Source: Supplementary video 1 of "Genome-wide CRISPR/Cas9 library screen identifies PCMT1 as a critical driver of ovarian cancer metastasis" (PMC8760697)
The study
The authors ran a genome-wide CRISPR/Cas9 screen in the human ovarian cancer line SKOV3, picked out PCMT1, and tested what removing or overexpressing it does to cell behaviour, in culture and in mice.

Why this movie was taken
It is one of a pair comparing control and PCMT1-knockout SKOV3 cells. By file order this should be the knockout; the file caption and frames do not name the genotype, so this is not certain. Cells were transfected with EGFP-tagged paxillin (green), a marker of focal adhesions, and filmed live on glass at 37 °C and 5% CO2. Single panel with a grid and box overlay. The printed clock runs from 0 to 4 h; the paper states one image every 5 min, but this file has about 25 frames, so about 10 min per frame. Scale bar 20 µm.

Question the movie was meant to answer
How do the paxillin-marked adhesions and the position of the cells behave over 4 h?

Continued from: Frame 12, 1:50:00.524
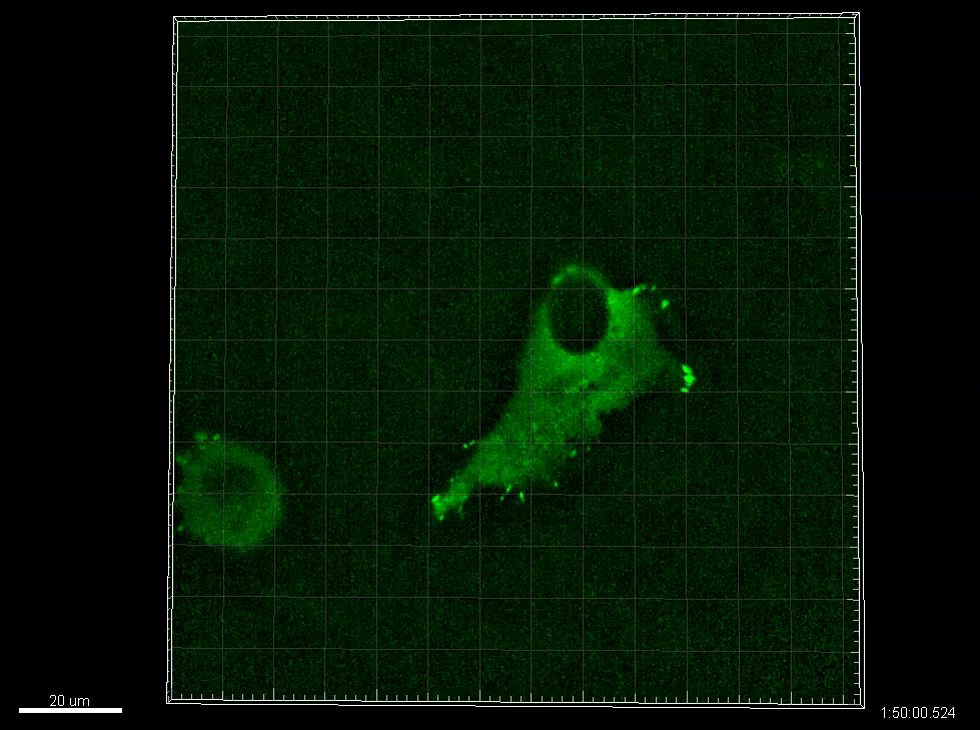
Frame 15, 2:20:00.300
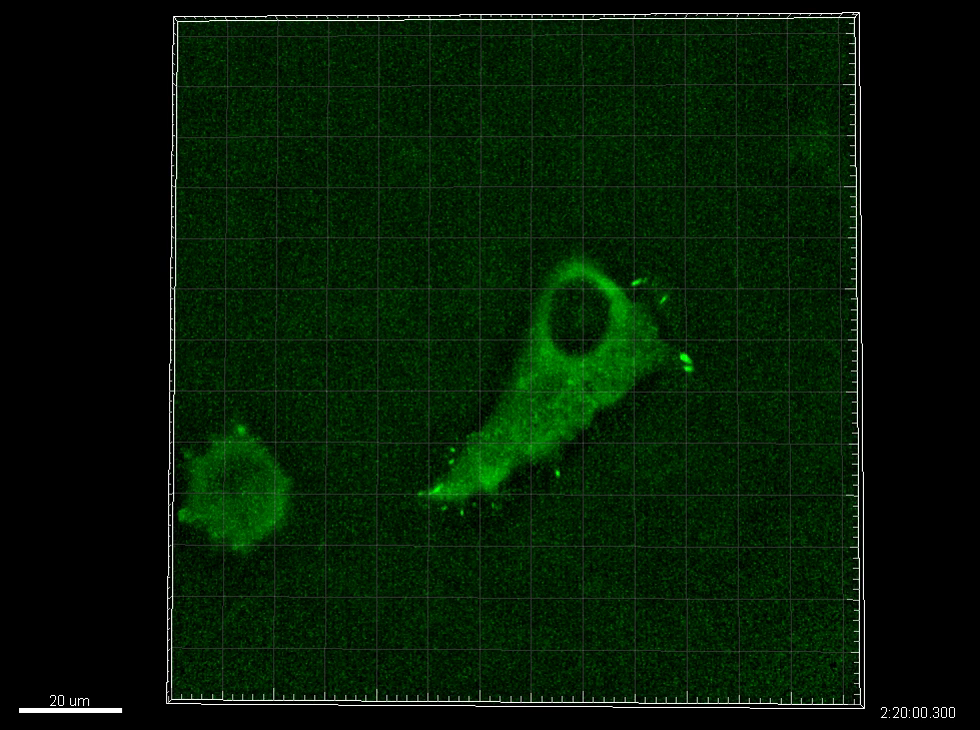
The brighter cell is redirecting itself into its narrow process, which fits stronger polarization. Over the first 20 minutes, the remaining broad-margin streaks and the adhesions at the base of the process disappear and the edge there draws in about 3 µm. The possible first attachment left by the blunt lobe behaves differently: its paxillin strengthens until 2:10 and stays fixed to the glass, so it was a real adhesion, and the withdrawing edge leaves it isolated outside the body. Meanwhile the neck of the process fills into a wedge. Only in the last 10 minutes does its tip renew its advance, by about 3 µm as a fine point, with small paxillin spots along both sides. Probably actomyosin contraction narrows the flank as actin pushes the tip out over young contacts.

The flank lobe and nuclear-end anchors hold apart from 1 to 2 µm of shared drift, though the lobe loses its smallest streak. Cytoplasm recedes slightly from the nuclear-end streaks and the void shifts about 2 µm toward the process, hinting at forward tension against an unreleased rear.

The neighbour becomes more angular, with blunt edge projections, without clear travel.

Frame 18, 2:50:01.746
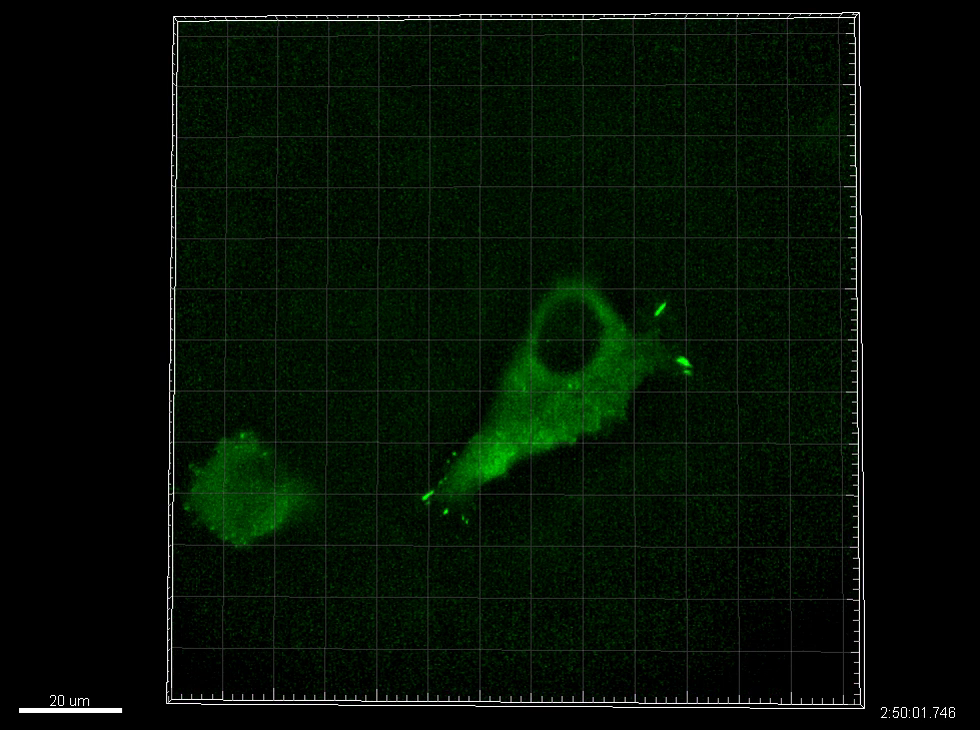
The brighter cell resumes shifting its body, now directly toward the narrow process, though it has not fully released its rear. The nuclear void and the edge behind it move about 4 µm that way, mostly by 2:40, while the flank-lobe and process-tip adhesions stay within about 1 µm, so drift cannot explain it.

Release accompanies this movement: between 2:30 and 2:40 the nuclear-end streak farther from the flank lobe disappears and the isolated margin adhesion almost vanishes. The remaining nuclear-end streak lengthens from under 2 to about 3 µm and its centre shifts about 1 µm inward, probably because actomyosin tension now falls on fewer anchors.

The process tip does not advance. Cytoplasm draws back from it, leaving a bright, separate streak and small spots, probably under thin membrane. The cell is therefore shortening between held grips, pulling its rear forward without yet gaining ground in front.

The neighbour briefly raises a knob, then withdraws it, and extends a hazy bulge about 4 µm toward the brighter cell without clear adhesions, perhaps above the focal plane.

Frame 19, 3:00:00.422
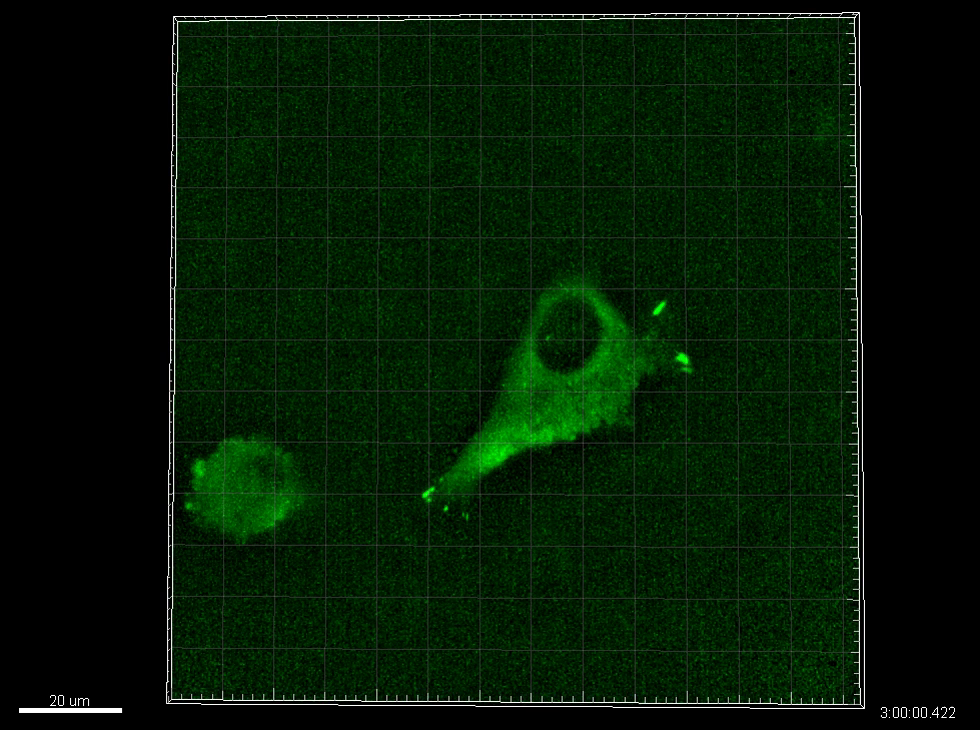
The brighter cell pauses its forward shift with its rear grips still attached. The nuclear void and both rear paxillin sites, the nuclear-end streak and the flank-lobe cluster, stay within about 1 µm. Dense cytoplasm still stops several micrometres short of the flank-lobe cluster, with weak, patchy signal between, and that gap is essentially unchanged. The rear adhesions are probably still tethered through thin membrane and actin bundles, and the nuclear-end streak thickens slightly, as expected if it carries tension.

The change is at the front: the neck of the process narrows by about 1 µm and some small paxillin spots along its side fade, probably as contraction squeezes cytoplasm back toward the body. The main tip streak persists and now looks double, perhaps split or joined by a second contact. The tip does not advance, so the body shift has not been followed by new outgrowth.

A small spot within the nuclear void is clearer than before, possibly an adhesion forming beneath the nucleus.

The neighbour loses its hazy bulge and rounds up, so that extension was short-lived. Brighter patches on its far edge could be adhesions or thickened membrane.

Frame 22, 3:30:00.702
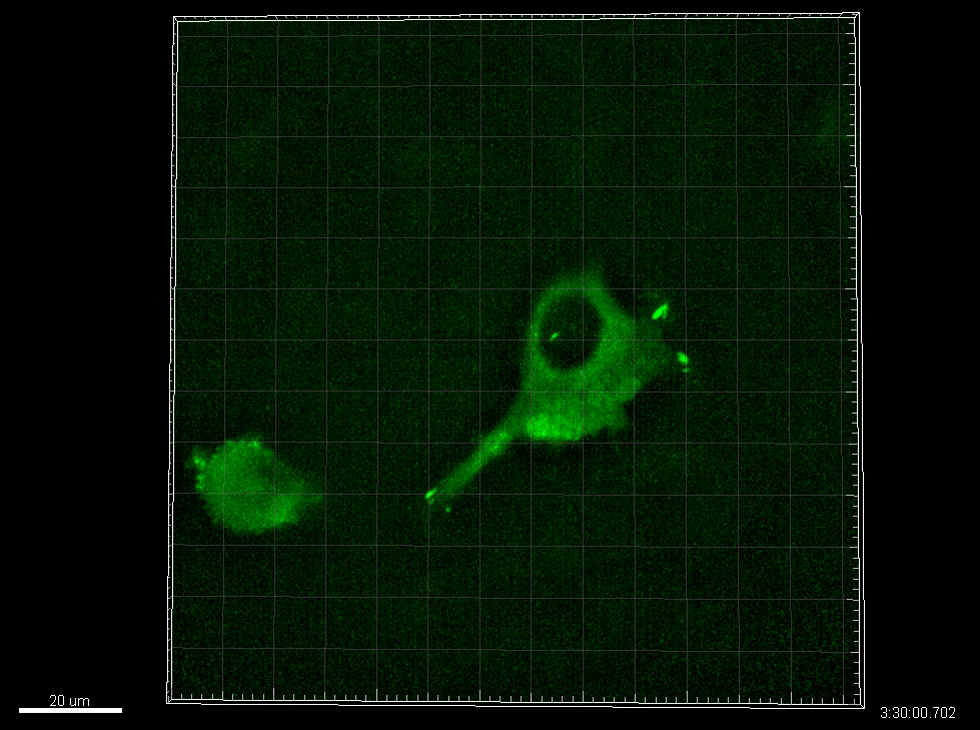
The brighter cell is withdrawing cytoplasm from its narrow process while its rear grips hold, so the polarization I inferred at 2:20 is reversing. The wedge-shaped neck thins step by step from roughly 6 to 3 µm, and bright cytoplasm collects where it joins the body. The tip streak stays put but looks smaller, with one nearby spot gone by 3:10. Actomyosin contraction probably squeezes the neck against that grip, making the process more tail-like.

At the rear, the nuclear-end streak thickens, consistent with reinforcement, and cytoplasm refills by about 3 to 4 µm toward the persistent flank-lobe cluster. The nuclear void moves no more than 1 µm, so the cell is reshaping between anchors, not travelling. A spot within the void lengthens into a streak about 2 µm long, probably an adhesion beneath the nucleus, though a structure inside it is possible.

The neighbour tapers toward the brighter cell, while its far edge resolves into paxillin spots that are more adhesion-like.

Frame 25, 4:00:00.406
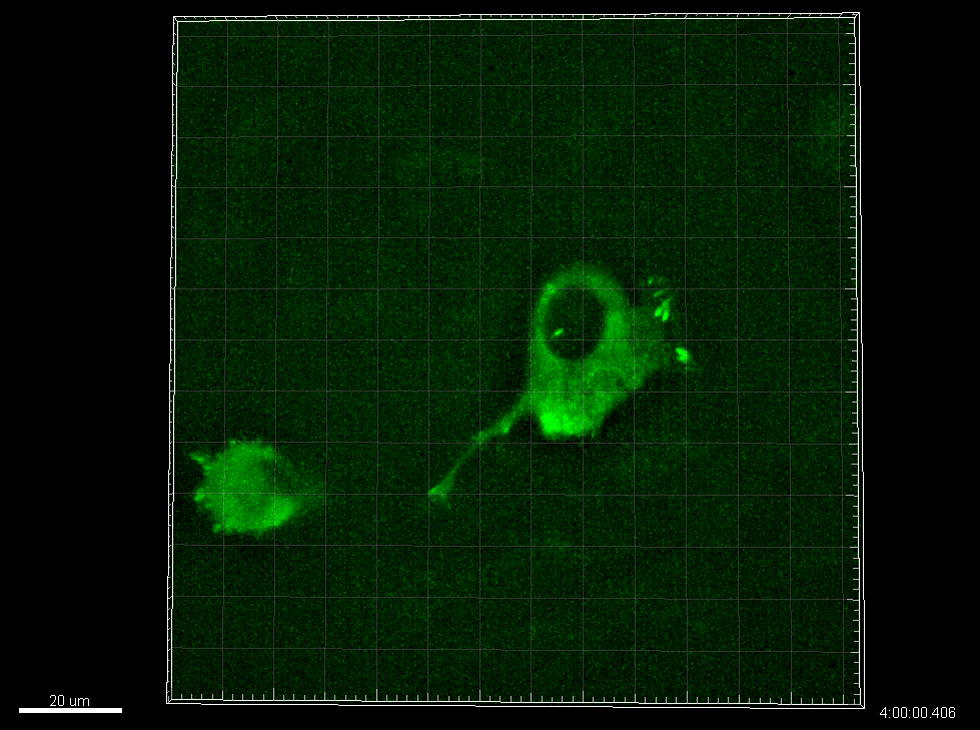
The brighter cell is draining its narrow process and building new grips at the opposite side, which supports the polarity reversal suggested at 3:30. Between 3:40 and 3:50 the process collapses from about 3 µm wide to a thin, kinked strand, while cytoplasm gathers in the body. Its tip stays attached, but the paxillin streak there weakens despite a brighter image and the small spot beside it disappears. Contraction is probably emptying the process faster than its last contact can disassemble, leaving a tail-like tether.

Beside the persistent nuclear-end anchor, a row of short, separate paxillin streaks appears stepwise, and the flank-lobe cluster holds. These are probably young adhesions under thin membrane. The nuclear void shifts 1 to 2 µm away from the process, while the streak inside it stays within about 0.5 µm of the outside anchors, favouring an adhesion beneath the nucleus.

The neighbour renews edge spots and has stayed within a few micrometres of its start. The brighter cell's nucleus has moved 11 to 13 µm over the glass in 4 h, about its own width, between adhesions that largely hold. Attributing this pattern to PCMT1 loss would need matched control cells.

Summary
A crawling cell moves by pushing its edge forward with actin, gripping matrix through integrin adhesions, and releasing its rear as actomyosin contracts. EGFP-paxillin marks those grips, with unbound cytoplasmic reporter outlining the body. The brighter cell began attached at a broad margin and the tip of a narrow process. By 0:40 it had built a flank lobe with its own adhesions, and until about 1:20 it extended and branched the process. Meanwhile, relative to the held adhesions, its nuclear region slid about 10 µm away from the lobe by 1:30, as the smooth flank opposite spread roughly 5 to 7 µm. One lobe adhesion was lost by 1:30 and the margin adhesions by about 2:20, as cytoplasm filled the process neck. Between 2:20 and 2:50 the nuclear region shifted another 4 µm toward the process, but the tip did not advance and rear grips persisted. Polarity then apparently reversed: the neck thinned from 3:00, collapsed to a strand by 3:50, and new adhesions formed at the nuclear end. The dimmer neighbour made only short-lived protrusions and stayed in place. The cell thus moves its body between grips rather than carrying all of them forward.

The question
The movie answers partly. Adhesions behave unevenly: the broad margin's streaks, present at 0:00, are gone by about 2:10; the flank-lobe cluster lasts from about 0:20 to 4:00, though some of its streaks are lost; and new streaks appear at the nuclear end from about 3:30. The stage drifts by about 10 µm, shown by both cells and by fixed adhesions, and this hides real movement. Once it is removed, the brighter cell's nuclear void moves 11 to 13 µm over 4 h, about its own width, mostly before 1:30, and the last hour partly reverses. The neighbour stays within a few micrometres of its start. Neither shows persistent migration. Ten-minute sampling, focus changes and two cells prevent reliable turnover rates. In the companion movie one cell has many long adhesions around and beneath its body and shortens from about 54 to 37 µm as one end withdraws. Neither file names its genotype and each offers only one or two cells, so no effect of PCMT1 loss can be concluded.

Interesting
First, the flank-lobe cluster persists for over 3 h while margin adhesions disassemble. Its turnover may be locally impaired, or tension may stabilize it. I am confident of the persistence, less so that the same adhesions last throughout. TIRF imaging every 30 s, photobleaching and myosin inhibition would test this.

Second, the nuclear region moves about 10 µm before the process is emptied into a tether (3:00–4:00), and new adhesions then form opposite. Contraction could drive both steps, though one cell shows them once. RhoA and Rac biosensors or local ROCK inhibition would test cause; longer filming would show whether the cell then moves away.

Third, a paxillin streak lies within the nuclear void, clear from 3:00 and growing to about 2 µm by 3:30. It stays with the outside anchors while the void shifts late on, so it is probably an adhesion under the nucleus, but an internal structure remains possible; I am moderately sure. A DNA dye, z-stacks and TIRF with a second adhesion marker such as vinculin would locate it.

